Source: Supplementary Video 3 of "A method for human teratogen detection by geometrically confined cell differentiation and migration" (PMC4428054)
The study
The authors grow human pluripotent stem cells as circular colonies 1 mm in diameter on Matrigel islands, with the surrounding substrate passivated (Pluronic F-127) to limit outgrowth. They induce mesoendoderm differentiation with Activin A, BMP4 and FGF2, and test whether such colonies can be used to screen drugs for effects on embryonic development.

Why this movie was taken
It is the drug-treated case, to be compared with separate movies of an untreated colony and a Penicillin G-treated colony. The colony is under mesoendoderm induction with Thalidomide (800 µM in the accompanying text; the movie legend gives no dose). The human line is not stated for this movie (the study uses H9, H1 and IMR90 iPS cells). Single panel, phase contrast, 10X objective, no fluorescent marker. About one quarter of the colony is in view, with the colony at upper right and the surrounding substrate at lower left. One image every 20 min, starting at induction; the printed clock runs from 0 to 67 hr. Scale bar 100 µm.

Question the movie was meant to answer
How do the cells of the colony, particularly at its edge, behave over about three days of induction in the presence of Thalidomide?

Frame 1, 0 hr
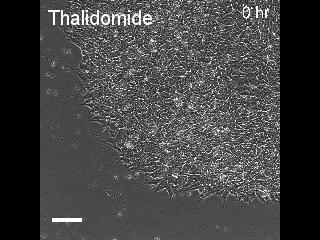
A human pluripotent colony, held to a Matrigel island, is just receiving Activin A, BMP4 and FGF2, the signals that push epiblast-like cells toward mesoendoderm. Pluripotent cells grow as a tightly joined epithelium held by E-cadherin. In other work on confined colonies, Activin/Nodal and BMP signalling through SMADs, with downstream WNT, turns on Brachyury most strongly near the border, where cells undergo an epithelial–mesenchymal transition and become motile, much as in the primitive streak. Thalidomide, a teratogen that binds cereblon and redirects its ubiquitin ligase to targets such as SALL4, could disturb that program, or cell adhesion and migration more generally. The movie tests how edge cells behave under it.

At the start the colony is a continuous, densely packed sheet: phase contrast picks out crowded cell borders, with no gaps and too little detail to follow single cells. Its curved margin still follows the island, so adhesion is confining it. Border cells, having neighbours on only one side, already extend pointed processes outward, especially along the lower margin; this is probably ordinary free-edge protrusion, since neither induction nor drug has had time to act. The passivated surface beyond carries only scattered small bodies, probably debris or stray cells, and no migrating sheet.

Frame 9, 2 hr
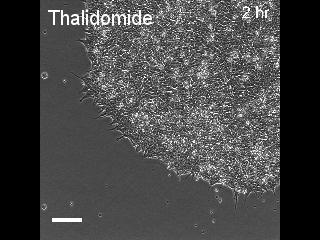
The colony is pulling its free edge inward, as an epithelium does when actomyosin tension exceeds its grip on the substrate. The lower-left margin retreats by several tens of micrometres, progressively and unevenly: the leftmost points move least while the stretch between them and the lower edge moves most, so stage drift alone cannot explain it. The margin becomes scalloped, with concave arcs spanning pointed anchors, a shape that suggests border cells share tension between remaining adhesions. Some spikes are therefore probably retraction fibres, and my earlier reading of them as mainly protrusions should be softened.

The sheet stays continuous, and bright patches appear inside it, probably where cells round up or pile up as it compacts. Two hours is early for a transcription-driven EMT, and no cells migrate out. The companion untreated, Penicillin G and uninduced colonies also draw back by about 25–40 µm in the same hours, so this early retraction needs neither the inducers nor Thalidomide; a shared step such as medium change, or withdrawal of a ROCK inhibitor if one was used, is more likely.

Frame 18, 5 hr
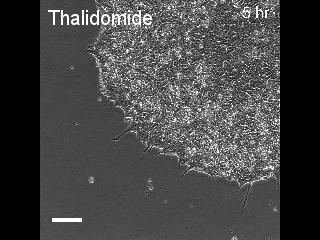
The colony keeps contracting, and its border is now held by fewer adhesions, some of which fail. Two attachments to the exposed substrate show the mechanics: the tip of one midway along the margin and of another at the lower edge stay put while the cell bodies behind them recede, drawing each link into a longer tether. This strengthens the reading of these spikes as retraction fibres or trailing tails rather than advancing protrusions.

Between anchors the edge bows inward in smooth, bright-rimmed arcs, as expected if border cells share actomyosin tension and their margin thickens. On the left flank, anchors that had held for most of the interval let go shortly before 5 hr, and the edge drops back by roughly 30 µm. Such slow loading then quick release suggests that integrin grip on Matrigel yields locally.

The sheet stays continuous and no cells emigrate, so cell–cell cohesion probably still exceeds substrate adhesion; nothing yet indicates EMT or a drug-specific effect.

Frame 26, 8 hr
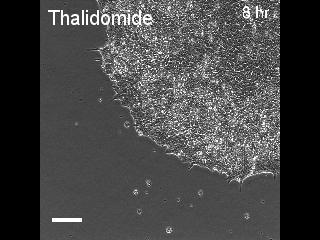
The colony keeps shrinking by giving up its remaining anchors one at a time. The tether at the lower edge has largely retracted by about 6 hr, whereas the tip of the mid-margin tether holds one spot for more than two further hours while the cells behind it draw back, leaving a deep bay above it. It lets go only around 8 hr, within 20 minutes, and the bay flattens, as expected if border tension is redistributed once a load-bearing adhesion fails. The flank above the bay retreats about 40 µm, while the leftmost anchor still holds on a lengthening tether.

These anchors probably grip Matrigel uncovered as the colony withdrew, since their tips lie close to its starting margin. A new bright-rimmed arc now spans two anchors at the lower edge, so the margin can re-form such arcs.

Loose round bodies, probably floating dead cells or debris, change place between frames, so they are not emigrants. The sheet remains coherent, with no visible EMT.

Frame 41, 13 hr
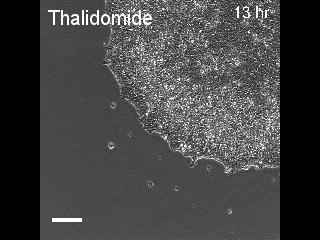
The colony is still tightening, but more slowly: most of the margin recedes only about 10–30 µm in five hours, so tension and adhesion are probably nearing balance. The leftmost anchor keeps its tip fixed on a taut, straight tether until shortly after 11 hr, then lets go within 20 minutes. The edge there rounds off, and a new corner forms slightly lower on the flank, as expected if a lost adhesion hands its load to neighbouring cells.

Along the lower margin, the bright-rimmed arc nearest the colony's edge of view flattens as its anchors give way. By contrast, the anchor partway along this margin barely moves throughout, and the arc beside it deepens and brightens by 13 hr. Local grip therefore still shapes the retreat. Short spikes that appear from about 11 hr could be new protrusions or fresh retraction fibres.

The sheet remains continuous with no emigrating cells. Any mesoendoderm program under way is not visible here, and no drug effect can be assigned.

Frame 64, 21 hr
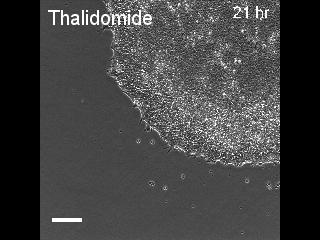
The colony has nearly stopped shrinking, and its border first smooths out, then roughens. The long-lived anchor on the lower margin gives way within about an hour, its bright-rimmed arc flattens, and by 16 hr the edge is one smooth curve, as expected when tension is spread over many border cells rather than a few strong adhesions. Net retreat is mostly only about 10–30 µm in eight hours, supporting a near balance between tension and grip. A small corner still forms on the left flank late on, and by 21 hr many short spikes fringe the margin. With the edge nearly stationary, renewed protrusion is a more plausible reading than before, though retraction fibres remain possible.

Inside, the sheet becomes finer-textured and lower in contrast away from the border, leaving a coarser, brighter peripheral band. Border cells may be differing in height or packing, perhaps because they respond differently to the inducers, but focus could contribute. No cells emigrate, so an EMT is not evident.

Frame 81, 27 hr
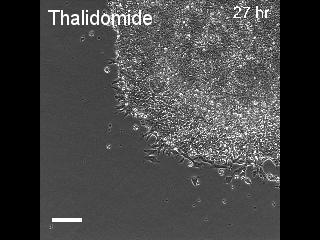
Cells at the colony border are beginning to break out of the epithelium, reversing the earlier contraction. From about 23 hr the short spikes along the lower margin lengthen into a fringe, and by 25 hr they have become elongated cells pointing outward, which supports reading the late spikes as protrusions. By 27 hr, spindle-shaped and rounded cells lie roughly 50–80 µm beyond the former edge. Some still join the sheet through thin bridges around open gaps, so cell–cell contacts are probably loosening.

This timing and shape fit a mesoendoderm EMT, in which E-cadherin junctions weaken and cells gain motility, but no marker confirms it. A companion colony without the inducers releases no cells in this time, which favours an induced program. The cells probably crawl over Matrigel uncovered by the earlier retreat. Some rounded ones could instead be dividing or dying.

Dispersal is uneven: the upper left flank still draws back slightly, by about 5–20 µm, with few cells leaving. Onset here falls between the untreated colony (about 22–24 hr) and the Penicillin G one (about 25–27 hr), so Thalidomide neither blocks nor clearly delays it.

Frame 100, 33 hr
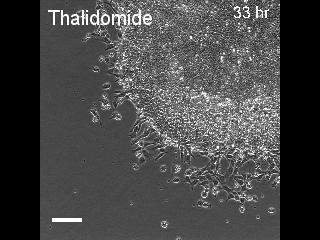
Dispersal now spreads around the whole visible border. The lower margin leads, its fringe thickening until loosely joined cells reach about 150–190 µm beyond the dense sheet. The left flank follows: pointed cells appear there by 29 hr, stretch outward, and by 33 hr several are separate, roughly 100 µm out. Its earlier quiet was therefore a delay, not a failure to disperse.

The compact edge hardly advances, and a bay opens on the left flank, so cells are peeling away rather than the sheet spreading. Many stay linked in strands aligned outward, with gaps opening and closing between them, as expected if junctions are weakened but still remodelled during a partial EMT. Rounded doublets may be dividing or dying cells.

The coarse peripheral band also gains a clearer inner boundary, about 180 µm inside the edge, with a bright ridge by 33 hr. This may mark piling up beside a border population responding differently to the inducers, but phase contrast cannot reveal fate. Thalidomide clearly permits substantial migration here.

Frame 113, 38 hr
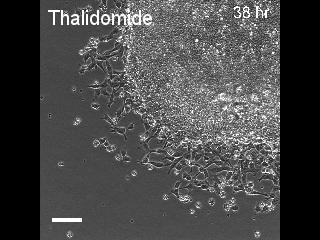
Border cells keep leaving the epithelium, but they now fill a zone around it rather than pushing it farther out. Along the lower margin the wide gaps of 33 hr close as more spindle and branched cells enter, and by 36 hr they form an open mesh that keeps changing its links. The outer limit there advances only about 20 µm, while the compact edge draws back about 25–40 µm, suggesting that the zone gains cells partly at the sheet's expense, though division could add some.

On the left flank, cells occupy the former bay by 35 hr, then spread to about 150 µm out. So that flank is catching up.

The stalled front, lined with many rounded cells, lies close to the colony's starting margin. It may mark the island's border, where passivated substrate denies integrins a grip; mitosis or death could also explain the rounding. Such a border is not an absolute barrier, because migrants of the untreated and Penicillin G colonies are already about 150 and 50 µm beyond their own starting margins, so weaker outward spread under Thalidomide, from a more contracted sheet, is possible.

Inside, the bright ridge breaks into clumps from about 36 hr, probably local piling or dying cells.

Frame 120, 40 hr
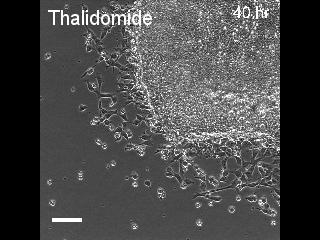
The colony separates further into a tight epithelial core and a shifting zone of migratory cells. The core draws back about 30–35 µm along its left flank and about 20–30 µm below, while the corner between them still holds. From about 37–38 hr the lower edge sharpens into a bright rim, probably because its cells thicken or stack under tension as neighbours detach.

Outside it, the mesh loosens again: gaps tens of micrometres wide open between strands, and links are remade within 20 min. The gap closure I described at 38 hr was therefore temporary. Cells with weakened junctions seem to pull apart and rejoin, as a partial EMT would allow.

The lower outer limit barely advances, and by 40 hr a thin chain of elongated cells runs along it rather than outward, though one brief arrangement cannot show that a boundary redirects migration. On the left flank, migrants now populate more of the space between the upper flank and the lower zone.

More loose round bodies lie beyond the migrants; their changing positions suggest shed, perhaps dying, cells. By this time the compact sheets of the untreated and Penicillin G colonies have not contracted in this way, so the shrinking core could be a Thalidomide effect, although each condition is one colony.

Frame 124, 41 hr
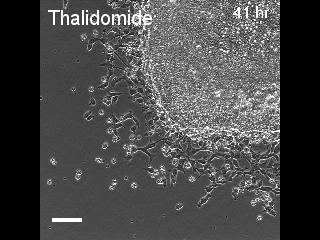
The epithelial core keeps tightening and begins to round up, while cells in the zone around it exchange neighbours without gaining ground. Over about 80 minutes its left flank withdraws roughly 15–35 µm and its lower edge about 10–15 µm, but the corner between them, which had held its place since about 21 hr, suddenly gives way by about 55 µm. An abrupt release after so long suggests that adhesion under this corner failed, letting the sheet's tension pull it toward a circle. Loss of border cells could contribute.

Migrants outside rebuild much of their network between successive 20-min images, too fast to follow most individuals; this suggests brief, weak contacts and vigorous protrusion. By 41 hr, branched cells link strands beneath the core, and one elongated cell points outward from the lower front.

The chain along the outer limit disperses within 20 minutes, so it gives no evidence of a boundary redirecting migration; the barely advancing front remains the better clue. Some round bodies beyond it hold their places throughout, probably settled or weakly attached, while others vanish, as drifting dead cells would.

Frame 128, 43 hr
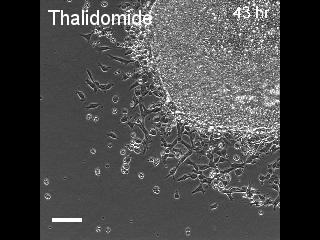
Cells leaving the colony now behave differently on its two sides. On the left flank, loosely clustered migrants resolve into separate, smooth spindles and branched cells, most of them distinct by 43 hr, with the outermost only about 20–30 µm farther out. This resembles a more complete loss of junctions, as in a mesenchymal state, although low cell density alone could favour single cells.

Below the core, migrants stay connected. Long branched cells stretch from the sheet into strands around open gaps, and a clumped chain lines the outer edge by 43 hr. The outward-pointing strand of 41 hr lasts about another 20 minutes, then is lost, and the front falls back by up to about 30–40 µm in places. That protrusion was therefore not an advance, and weak outer grip or pulling between linked cells could explain the retreat.

The core goes on rounding. Its corner between the left flank and the lower edge retreats about 45 µm more, roughly 100 µm since 40 hr, while the upper flank moves only about 15–20 µm and the lower edge is almost stationary. This is how a sheet under tension behaves when its least curved adhesive hold is lost, and migration continues meanwhile under Thalidomide.

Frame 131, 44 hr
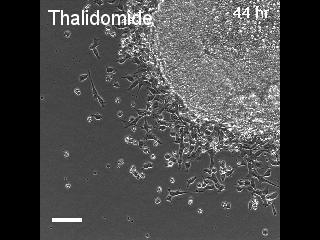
The migratory zone below the core breaks apart: its open mesh loses most long links within 20 minutes. By 44 hr many cells crowd into a band against the core, roughly 80–100 µm deep, while an outer group of small clusters and single cells is left behind a mostly bare gap, crossed by a few thin strands. Tension between linked cells could pull weak junctions apart and drag inner cells toward the core, though continued release of border cells would also fill the band.

The outer limit stays near its earlier position. An elongated cell, probably the same one, slides along it for about 60 µm in 40 minutes, as it might along an adhesive boundary.

On the left flank, one spindle holds its place and stretches, while fewer isolated spindles remain and migrants cluster beside the upper core. Separation there is therefore less settled than I suggested at 43 hr. The core retreats another 10–25 µm around its flank and corner and about 15 µm below. Thalidomide has not stopped motility.

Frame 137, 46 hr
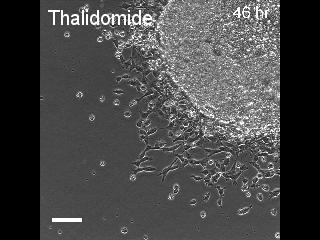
The migratory zone repairs itself, so the break-up I described at 44 hr was a transient rearrangement. Within about 40 minutes strands again cross the gap below the core. Later, long spindle-shaped cells link end to end toward the lower left, and by 46 hr they form an open mesh with gaps tens of micrometres wide. Cells that readily drop and remake contacts still fit a partial EMT. The outer limit hardly moves, so migrants refill old ground, as weak grip beyond it would predict.

On the left flank, the long isolated spindle is gone within 20 minutes. A neighbouring cell stretches and holds its place for about an hour, then rounds and is absent by 46 hr, probably having detached or died. Isolation thus seems precarious here, while most migrants stay grouped nearer the core.

The core's left flank withdraws another 25–40 µm and its contour becomes smoother and rounder, as expected of a cohesive epithelium under tension; the lower edge is nearly stationary. Motility persists under Thalidomide.

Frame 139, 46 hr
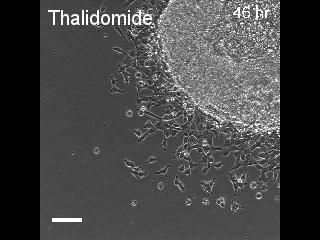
The migratory zone comes apart again while the core shifts by only about 10–20 µm. The linked spindle cells at the lower left lose their bridge to the zone within about 20 minutes and end as a small isolated group. Elsewhere below the core, strands change partners but persist, and at the outer front angular clusters with short processes sit apart from them. The front itself hardly moves, so cells keep swapping weak contacts without gaining ground, as a partial EMT beside poorly adhesive substrate would allow.

On the upper flank, a bright heap of rounded cells against the core gives way to flatter cells, then to spindles and branched cells reaching outward. Some may have respread, while others detached. Most round bodies beyond the migrants vanish together within one step, which suggests that fluid movement, perhaps a medium change, swept away loosely held, probably dying cells. Those that had held their places were therefore at most weakly attached. None of this is attributable to Thalidomide specifically.

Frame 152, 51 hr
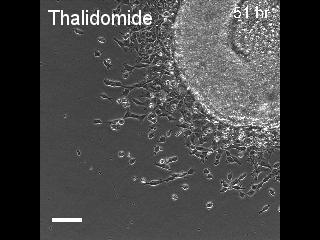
The epithelial core tightens again while its inner structure sharpens. Its left flank withdraws steadily, by about 30–50 µm over five hours, and the lower edge is almost stationary. By 48 hr a dark furrow separates a coarse-textured centre from the smoother peripheral band, and it moves inward with the flank, leaving the band roughly 190 µm wide. The centre may be compacting. Alternatively, the band may be a layer of border-derived cells advancing inward: in related work on such colonies, border cells become Brachyury-positive and migrate inward to form a ring within three days [PMC5561212]. Phase contrast shows only that the two regions differ in height or packing.

Below the core, bright, rounded cells crowd against the edge from about 47 hr, and a dark seam later divides them from the sheet. They may be cells newly released, migrants pulled back, or dying cells.

Migrants on the left flank finally gain ground: by 51 hr strands and separate cells reach roughly 50–100 µm farther out. The lower front stays put, although an end-to-end spindle chain forms near it. My "no ground gained" reading thus holds only below the core. Motility continues under Thalidomide.

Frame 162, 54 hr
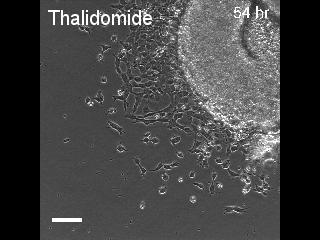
The core keeps reorganising inside while migration around it gains little ground. The furrow darkens and moves inward by about 20–35 µm, and by 54 hr a dark band also curves past the far side of the coarse centre. Because the left flank retreats only about 15–20 µm, the band widens to roughly 210 µm. The centre is therefore becoming enclosed, as a raised or rounded mass would be, or as it would if a ring of border-derived cells closed in on it. The Penicillin G colony forms a similar furrow by about 52 hr, so this structure is not specific to Thalidomide.

Beneath the core, the crowded rounded cells persist beyond the seam. At 54 hr a blurred, bright patch covers part of them in a single image, without a matching build-up just before; its loss of focus suggests a loose clump above the focal plane or cells briefly lifted, rather than established growth.

On the left flank, migrants settle into a denser mesh with small gaps. A long spindle reaches outward near 53 hr but is lost within 20 minutes, so the advance I noted at 51 hr has stalled. The lower zone instead fragments into short chains and single cells. Weak contacts are still being remade under Thalidomide.

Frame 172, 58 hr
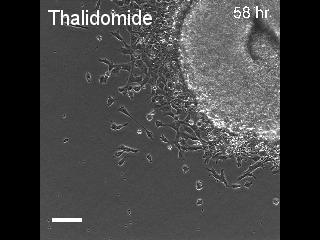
The migratory zone below the core contracts into a compact skirt, then begins to reach out again. Within 20 minutes of 54 hr the blurred patch is gone and the granular band lies in focus beyond the seam, so its cells stayed where they were. Around 56 hr, strands below it form open loops. By 57 hr these have drawn in, a thin, cable-like edge bounds the band and few cells remain beyond, probably because linked migrants pull one another inward while others detach. Elongated cells then point outward, and by 58 hr a branched chain extends roughly 80–100 µm, so motility persists under Thalidomide.

The left-flank mesh changes partners with little net advance. The core's left edge has almost stopped retreating, and its lower edge now reverses, moving outward by about 15–20 µm; settled specks on the substrate barely shift, so this is the tissue spreading or sliding, perhaps because tension has eased. The furrow meanwhile moves inward another 15–20 µm and the centre narrows and looks smoother, consistent with internal compaction, an inward-moving border layer or a focus change.

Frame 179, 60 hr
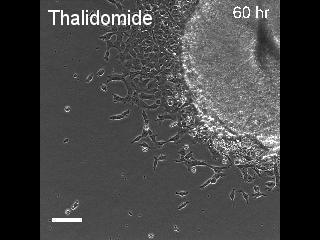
The epithelial core is now reshaping from within and along its lower edge, while its migrants detach and regroup around it. The furrow shifts inward by about 20–30 µm, slowly at first and faster toward 60 hr, as the left edge retreats only about 10 µm. The furrow also broadens and blurs, and less of the central mass remains in view, so it is probably still compacting, rising or being closed over, though a focus shift would look similar.

The lower edge moves outward again, by about 15–20 µm. Along it a dark seam becomes sharper and longer from about 59 hr, dividing the core from the granular band, which suggests a step in height or weakening cohesion between the two populations. The core may therefore be spreading toward, or pressing against, the cells that left it.

Below the band, the branched chain of 58 hr is soon remodelled, and by 60 hr separate spindles lie up to about 60 µm beyond its limit. That front is therefore not strictly fixed, although some outer cells may be drifting or weakly attached. The left-flank mesh becomes denser with little net advance. Motility persists under Thalidomide.

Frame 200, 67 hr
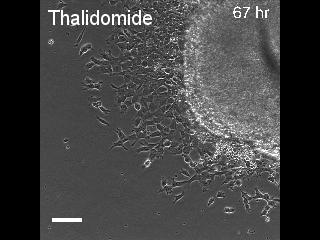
The migratory zone finishes as a nearly continuous, wider collar around a core that has begun to spread again on one side. On the left flank, migrants gain roughly 50–60 µm by about 62 hr, then mostly hold that limit while pioneer cells change shape and partners, so the stall I described there was not permanent. The diagonal stretch between flank and lower zone, sparse at 60 hr, fills with linked spindle and branched cells by 67 hr; continued release, migration and division could all contribute. Below the core, the front fluctuates with little lasting advance.

The core's left edge is almost still, but its lower-left corner advances about 30 µm and its lower edge about 10–25 µm, so contraction has given way to slow spreading there. The granular band beside the seam splits into two patches by about 65 hr; between 66 and 67 hr one gives way to flatter, branched cells around open gaps, probably by respreading, though some may have detached.

The furrow narrows and shifts inward roughly 10–20 µm as the core's texture smooths. Border-cell dispersal persists for three days under Thalidomide. Beside the untreated and Penicillin G colonies at this time, the core is much smaller and the collar sparser, with fewer joined cells.

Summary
Cells in a confined pluripotent epithelium balance junctional cohesion and actomyosin tension against grip on Matrigel. From 0 to 21 hr the colony contracted without releasing migrants: its left flank withdrew about 100 µm, with scalloped edges and tethers letting go one by one until the border smoothed. Short protrusions then fringed it, and from 23–27 hr border cells lengthened and broke out, first below and then on the left flank by 33 hr. Timing and shape fit a mesoendoderm EMT, unconfirmed without markers. From 33 hr the colony split into a cohesive core and a zone of spindle and branched cells that repeatedly broke and remade contacts, as in a partial EMT. The core's flank kept withdrawing until about 54 hr, ending roughly 330–350 µm inside its starting line; its lower-left corner held until 40 hr, then gave way by about 100 µm in three hours, rounding the core. After about 51–54 hr the lower edge reversed and moved outward by about 40–65 µm. A furrow sharpened inside from 46–48 hr, and migrants filled a nearly continuous collar by 67 hr.

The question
Under Thalidomide, edge cells first retreated together (0 and 21 hr), then left the epithelium from about 23–27 hr as elongated, loosely linked cells (41 and 46 hr), and still surrounded a compact core at 67 hr. The companion movies place this. Early retraction occurs in every colony, even uninduced, so it is not a drug effect. Breakout starts at about 22–24 hr untreated and 25–27 hr with Penicillin G, and never without induction, so Thalidomide neither blocks nor clearly delays it. What differs is the later inward movement: between 21 and 54 hr this core retreats about 170–220 µm along the flank and diagonal, against about 10–100 µm in the two induced controls, in line with the authors' legend. Its migrants form a sparser, more broken network. Each condition is one quarter of one colony, so this is a comparison, not a statistic. Mesoendoderm identity is not shown, rounded bodies cannot be sorted into dead, dividing or detached cells, and stronger contraction cannot be separated from cell loss.

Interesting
Migrants largely refilled lost ground. Along the lower-left arc their main front never passed the 0 hr colony edge, whereas it went about 50 µm beyond it with Penicillin G and at least 150 µm beyond it untreated. The island border is therefore not an absolute cap. Measured from the contracted edge at 21 hr, the front advanced at most about 150 µm here and about 130–140 µm with Penicillin G, so deeper contraction, rather than weaker motility, may explain much of the shortfall. Confidence is moderate; settled specks show negligible stage drift where they could be followed. Test by labelling Matrigel and tracking single cells in replicate colonies.

The core developed a furrow between its border band and centre, which moved inward from about 48 hr. Similar furrows form in both induced controls, so it belongs to induction. In related work, Brachyury-positive border cells migrate inward to form a ring by day 3 [PMC5561212], so the furrow may be that ring's inner limit; a centre rising into a mass is the alternative. Confidence is high for a real boundary, low for its cause. Test with confocal height maps and Brachyury, SOX17 and SOX2 staining.

Contraction preceded dispersal by about a day, but the uninduced colony contracted too and released no cells, so contraction alone does not cause dispersal. Tension might still help weaken junctions once induction has begun. Confidence is low. Test with timed blebbistatin or ROCK inhibition while imaging E-cadherin and a Brachyury reporter.

